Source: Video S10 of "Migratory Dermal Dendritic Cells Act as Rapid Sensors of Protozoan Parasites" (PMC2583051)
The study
The authors use intravital two-photon microscopy in the ear skin of living, anaesthetised mice to watch dendritic cells of the skin, in normal tissue and after the protozoan parasite Leishmania major or other material is injected into the dermis.

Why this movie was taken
It is part of a test of how dermal dendritic cells deal with inert particles when parasites are also present. The mouse is CD11c-YFP, so dendritic cells are yellow. Fluorescent 2 µm beads (red) were injected into the dermis together with L. major promastigotes, which carry no label and so cannot be seen directly; the methods give 2.5×10^5 of each. A companion movie shows beads alone. Single panel, maximum projection of a 24 µm stack, one stack every 30 s, 62 frames; the printed clock runs from 00:00:00 to 00:30:30. The time since injection is not given for this movie. Scale bar 12 µm.

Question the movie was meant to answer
How do dermal dendritic cells behave, in shape, movement and handling of the beads, when beads and parasites are both in the tissue?

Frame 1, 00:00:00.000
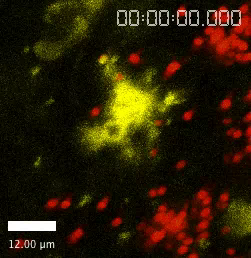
A dermal dendritic cell, an antigen-sampling sentinel of the skin, sits in collagen-rich interstitium seeded with 2 µm beads and unlabelled *L. major* promastigotes. CD11c-driven YFP fills its cytoplasm, so the signal reports cell shape. In other work, such cells crawl through resting dermis, probe with actin-driven processes, engulf particles into vacuoles and can slow down and change shape when they sense microbes or injury. Beads offer a surface to bind but no parasite molecules, so the test is whether nearby parasites alter the cell's movement and whether it then takes up inert particles too.

At this moment the cell is spread rather than compact: from a body about 10 µm wide it sends blunt, branched processes in several directions, spanning over 25 µm. That suggests active probing, though one frame cannot show motility. A few beads overlap its processes, one at the tip of an arm, but a projection through 24 µm cannot separate uptake from beads lying above or below. Most beads remain free or clumped away from it. A rounded, YFP-excluding space about 2–3 µm wide at the base of one lobe could be a vacuole, possibly holding an unseen parasite, while a larger one beside it may simply be a gap between processes. Dimmer YFP-positive cells lie nearby.

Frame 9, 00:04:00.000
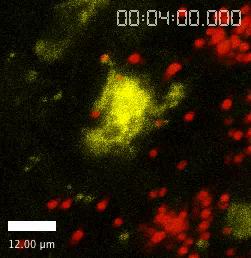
The dendritic cell is probing in place: its body stays put among beads that barely move, while its processes extend and withdraw within minutes. Below the body, a faint arm already reaches one bead in the first 30 s. It consolidates into a solid strand by 1:00, holds until 2:30, thins at 3:00 and is gone by 3:30, leaving the bead where it was. So contact of about three minutes did not lead to uptake or dragging here. The inner of the two upper beads is largely masked by cytoplasm between 1:00 and 2:00, then reappears in the same place. Meanwhile a sheet of cytoplasm spreads from the base of the upper arm down the opposite flank, its edge overlapping another bead from 3:00, while the upper arm thins to a strand still ending at its bead. The side process briefly forms a ring at 0:30, perhaps a ruffle or cup, with no bead visible inside.

Actin polymerisation and actomyosin retraction probably drive this. Cytoplasm has filled the larger dark space, supporting a gap between processes; the smaller one persists less sharply, its contents unknown. Without the bead-only comparison, none of this can be attributed to parasites.

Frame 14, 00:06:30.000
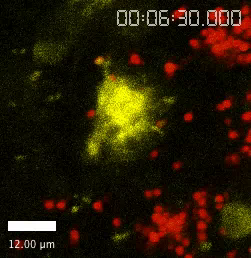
The dendritic cell keeps remodelling its processes without crawling. Its side process reopens as an elongated loop at 4:30, with no bead visible in its dark centre, then thins steadily until only a faint, seemingly detached piece, about 3 µm long, remains at 6:30. A thin link below detection is likelier than true shedding. Repeated ring formation fits a ruffle or macropinocytic cup sampling fluid, though an unlabelled parasite could have been probed unseen.

Meanwhile the broad lower lobe narrows into a finger with a bright tip, probably as actomyosin draws back part of the sheet and cytoplasm gathers at its end. The dark space at its base persists but blurs as a cleft opens beside the finger, which slightly favours a gap between lobes over a vacuole.

The flank bead the sheet overlapped at 4:00 now lies just outside the cell edge, so that contact was not uptake. Beads on the upper arm and lower side stay associated with thin processes, but none is clearly drawn inward.

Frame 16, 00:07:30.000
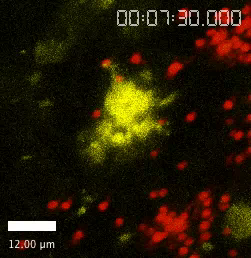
The dendritic cell gathers its cytoplasm into a rounder body while extending fresh processes, and it begins to draw a bead toward itself, still without crawling. The outer upper bead, held by the thin upper arm, shifts roughly 1 µm cellward relative to neighbouring free beads, closing on the inner bead, which stays put. Tension in the tether, probably actomyosin contraction as the body rounds up, would pull it this way; the bead remains outside the body.

The seemingly detached side piece lengthens to about 5 µm and now nearly rejoins the body, supporting a thin link rather than shedding. A small, faint knob also appears beyond the upper edge, and the lower finger broadens into a diffuse lobe, consistent with renewed actin-driven protrusion.

The cleft beside that finger closes, leaving the 2–3 µm dark space rimmed by bright cytoplasm. This weakens the earlier leaning toward a gap: it could be a closing macropinocytic cup or a vacuole, perhaps with an unseen parasite, though lobes overlapping in projection would look the same. No bead is visible inside.

The flank bead touches the cell edge again at 7:00, then is left outside as that flank pulls back.

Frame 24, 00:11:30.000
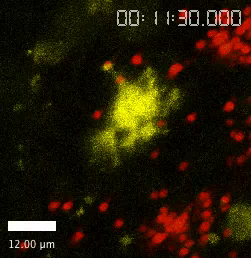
The dendritic cell is shifting its protrusive activity to its upper and side edges while still not migrating. The faint upper knob extends by 8:00, then fills into a solid arm, and the side process is visibly joined to the body by a thin strand at 8:00, confirming it was never shed. That process thickens by 10:00 and spreads into a ruffled lobe by 11:30, probably as branched actin widens the tip and cytoplasm flows in. The body's centre shifts about 1–1.5 µm the same way, beyond the slight bead drift, withdrawing from the flank bead. Below, the lobe shortens and broadens while a thin spike emerges.

The dark space enlarges to about 4 µm, becomes angular and opens into a cleft by 11:30, so a gap between lobes again seems likelier than the sealed vacuole I considered.

The tether keeps hauling the outer upper bead cellward until about 8:30, when it lies roughly 1.5 µm nearer the cell than at 6:00; the pull then stalls and the bead keeps most of that gain. The tether thins to a faint thread by 11:30, yet YFP strengthens over the bead. Cytoplasm may be collecting at or around it, so this is binding with a short pull, not engulfment.

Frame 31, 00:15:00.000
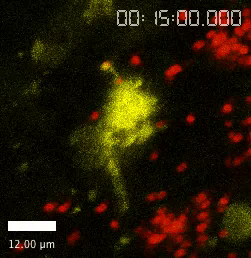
The dendritic cell has reversed its polarity of probing: it takes down its upper and side processes and invests in one long dendrite below. The thin spike advances about 11 µm in 3.5 minutes, roughly 3 µm/min and nearly steadily, while a faint, thin sheet spreads beside its base. Actin assembly at the tip probably drives this, perhaps guided by a collagen fibre. The tip touches no bead, so bead contact does not explain the extension; an unseen parasite cue is possible but untested.

Meanwhile the side lobe narrows to a spike by 13:00 and is gone by 14:00, along with the upper arm and a brief process toward the paired beads, which stay put. The body shifts about 1 µm back, so the earlier drift was not the start of migration.

The dark space becomes round and rimmed again, with a second beside it, before dimming by 15:00. My preference for a gap was too strong; vacuoles remain possible. The outer bead's tether thickens without pulling it in.

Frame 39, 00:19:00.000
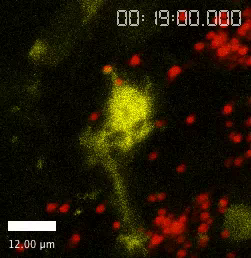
The dendritic cell turns the tip of its long lower dendrite from a growing spike into a broad probe. The tip advances another 7–8 µm by about 17:30, still near 3 µm/min, then slows to roughly 1 µm/min with the dendrite about 22 µm long. Its end swells into a lobe about 7 µm wide beside the bead clump, probably as actin branches at the tip. At about 16:00 it meets a small YFP-positive fragment that had lain there since the start, so part of the lobe may be another cell's process. The lobe soon holds far more YFP than the fragment did, so most of it is probably this cell's. No bead is visibly hauled back, and the cell body does not follow.

Both dark spaces now persist, rimmed by cytoplasm and 2–4 µm across, for four minutes while nearby edges remodel. This strengthens the case for vacuoles, though they hold no beads and parasite contents remain unproven.

YFP over the outer upper bead peaks at 16:30, then fades by 17:30, suggesting reversible coverage. That bead shifts a further 0.5–1 µm cellward, perhaps another slight pull by its tether, but is not internalised.

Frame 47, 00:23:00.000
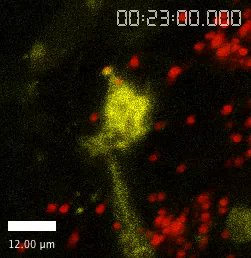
The dendritic cell keeps extending its long dendrite while its body stays anchored, so it is still searching rather than migrating. The brightest part of the tip lobe moves about 2 µm farther, mostly between 19:30 and 21:30, and its leading edge runs out of view, so growth beyond that is hidden. The distal shaft widens while the neck near the body thins, suggesting cytoplasm moves toward the tip. Because lobe and shaft advance together, the lobe is more likely this cell's own.

At the dendrite's base the diffuse sheet draws back into a compact lobe, probably by actomyosin contraction. The two dark spaces stay visible through about 22:30, one becoming elongated, then blur by 23:00. They may be vacuoles that are shrinking or tilting out of view; their contents remain unknown.

Toward the two upper beads the body builds a broader cone. YFP again strengthens over the outer bead by 23:00, though the spacing between the two beads barely changes. This is close association, not demonstrated engulfment, while the flank bead remains outside.

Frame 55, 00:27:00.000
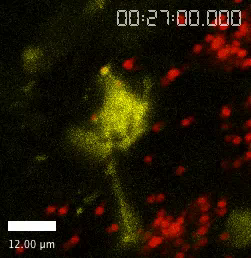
The dendritic cell is now withdrawing its long dendrite and redirecting protrusion to other sides, so the search toward the bead clump was reversible. The tip leaves the edge of view mainly between 24:00 and 24:30, briefly sends a thin extension back to it near 26:00, and then withdraws again, some 2–3 µm in all. As it pulls back, a patch of YFP gathers beside the shaft next to a single bead at 24:00, joins the shaft as a sideways bulge at 24:30 and shrinks by 25:30, leaving the bead in place: another touch without capture. The terminal lobe is much narrower by 27:00. Actomyosin contraction with loss of tip actin probably drives this. No bead returns with it, and the body stays anchored.

Meanwhile the compact lobe at its base spreads again into a broad sheet, and a thin process about 6 µm long rises from the opposite upper corner after 26:00.

YFP over the outer bead drops at 23:30, then strengthens from 25:30 and now nearly matches the bead's outline. This could be a phagocytic cup or tight wrapping, but earlier coverage reversed and the bead comes no nearer. Cytoplasm again touches the flank bead. The dark space at the base is visible again, so the earlier blurring was not lasting closure.

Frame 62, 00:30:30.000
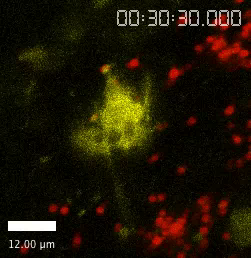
The dendritic cell empties its long dendrite rather than reeling it in: after 29:00 the terminal lobe and shaft thin to a faint thread by 30:30, while the tip retreats only about 2 µm. The terminal region loses most of its YFP in these last minutes, far more than bleaching could take. Cytoplasm probably flows back, though the dendrite could be tilting out of the imaged depth. A faint patch remains beside the bead clump, roughly 2 µm nearer the body than the fragment that lay there before the tip arrived; it could be that fragment, displaced, or a remnant of the tip.

The opposite corner process lengthens to about 9 µm, so probing continues elsewhere. YFP peaks over the outer bead near 29:00, then partly uncovers it, weakening the phagocytic-cup reading; cytoplasm now overlaps the flank bead instead. A dim bead at the upper rim of the body, glimpsed at intervals since about 5:30, shows again as the edge draws back, so masking by cytoplasm need not mean uptake.

Two rounded dark spaces, 2–4 µm across, stay rimmed from 27:30 onward, with a fainter third by 30:30. Vacuoles are likely, but no beads are visible inside and parasites remain unproven. Over 30 minutes the cell probes without migrating or clearly engulfing a bead, the most it achieves being a 1–2 µm pull on the outer bead; attributing that to parasites needs the bead-only comparison.

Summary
The dermal dendritic cell samples the dermis from a nearly fixed body, probably by balancing actin-driven protrusion against actomyosin retraction. From 0:00 to 7:30 it repeatedly makes and withdraws short processes; a thin arm touches a bead from the first 30 s and leaves it by 3:30. Between about 6:30 and 8:30 a tether draws the outer upper bead roughly 1.5 µm cellward, then stalls. Between 8:00 and 11:30 the cell enlarges its upper and side processes, and it dismantles them by 14:00. It then commits to one long dendrite, growing near 3 µm/min from about 11:30 to 17:30. The tip broadens beside a bead clump, creeps on to the edge of view, then retracts from about 24:00; the shaft thins to a thread by 30:30, while another process lengthens opposite. Cytoplasm probably shuttles between these outgrowths. Rounded YFP-excluding spaces recur at the body's base, with two or three at the end. The body drifts only 1–2 µm, and neighbouring beads, apart from the tethered one, stay in place.

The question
This movie answers the question partly. With beads and parasites both injected, the one cell followed closely stays anchored but remodels its shape vigorously, including a dendrite over 22 µm long (0:00, 15:00, 23:00, 30:30). It touches or overlaps several beads and pulls one by 1–2 µm, yet none is clearly internalised. That outer upper bead, tethered from 0:00 to 30:30, is the closest candidate for uptake, but its YFP coverage rises and falls; projection leaves hidden uptake possible. In the companion movie with beads alone, the cell draws its rear away from a bead it had overlapped, its centre moving about 9 µm in 6 minutes before slowing, and leaves the bead behind. Part of that movement is the cell becoming more compact. So failure to carry beads off is common to both, while staying anchored with a long dendrite is seen only here. This fits other work in which dermal dendritic cells stop crawling and send out long pseudopods during *L. major* infection (PMC8172142). With one cell per condition and unlabelled parasites, this movie alone cannot show that parasites caused the halt, the dendrite or the probable vacuoles.

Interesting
1. Rounded, YFP-excluding spaces 2–4 µm across recur without visible beads, most clearly at 15:00–19:00 and 27:30–30:30. They could be macropinosomes or parasite-containing vacuoles. In a companion movie with labelled parasites, similar spaces contain parasites, but the cell given beads alone also shows dark pockets. I am moderately sure they are vacuoles and unsure of their contents. Labelled parasites, a fluid-phase dextran and single optical sections would distinguish these.

2. The long dendrite extends past beads, then fades along its length while its tip retreats little. This could be cytoplasm draining from a process held by matrix. Growth is clear; drainage is uncertain, since tilting out of the imaged depth would look similar. A membrane marker, collagen second-harmonic imaging and a deeper stack would test it.

3. The outer upper bead is pulled about 1.5 µm cellward by 8:30, then stays tethered outside the body while its YFP coverage cycles, with peaks near 2:30, 14:30, 16:30 and 29:00. This could reflect adhesion with repeated, failed engulfment. I am confident of the association and the pull, less so of phagocytic attempts. Imaging F-actin in the cell, with opsonised and plain beads, would help.

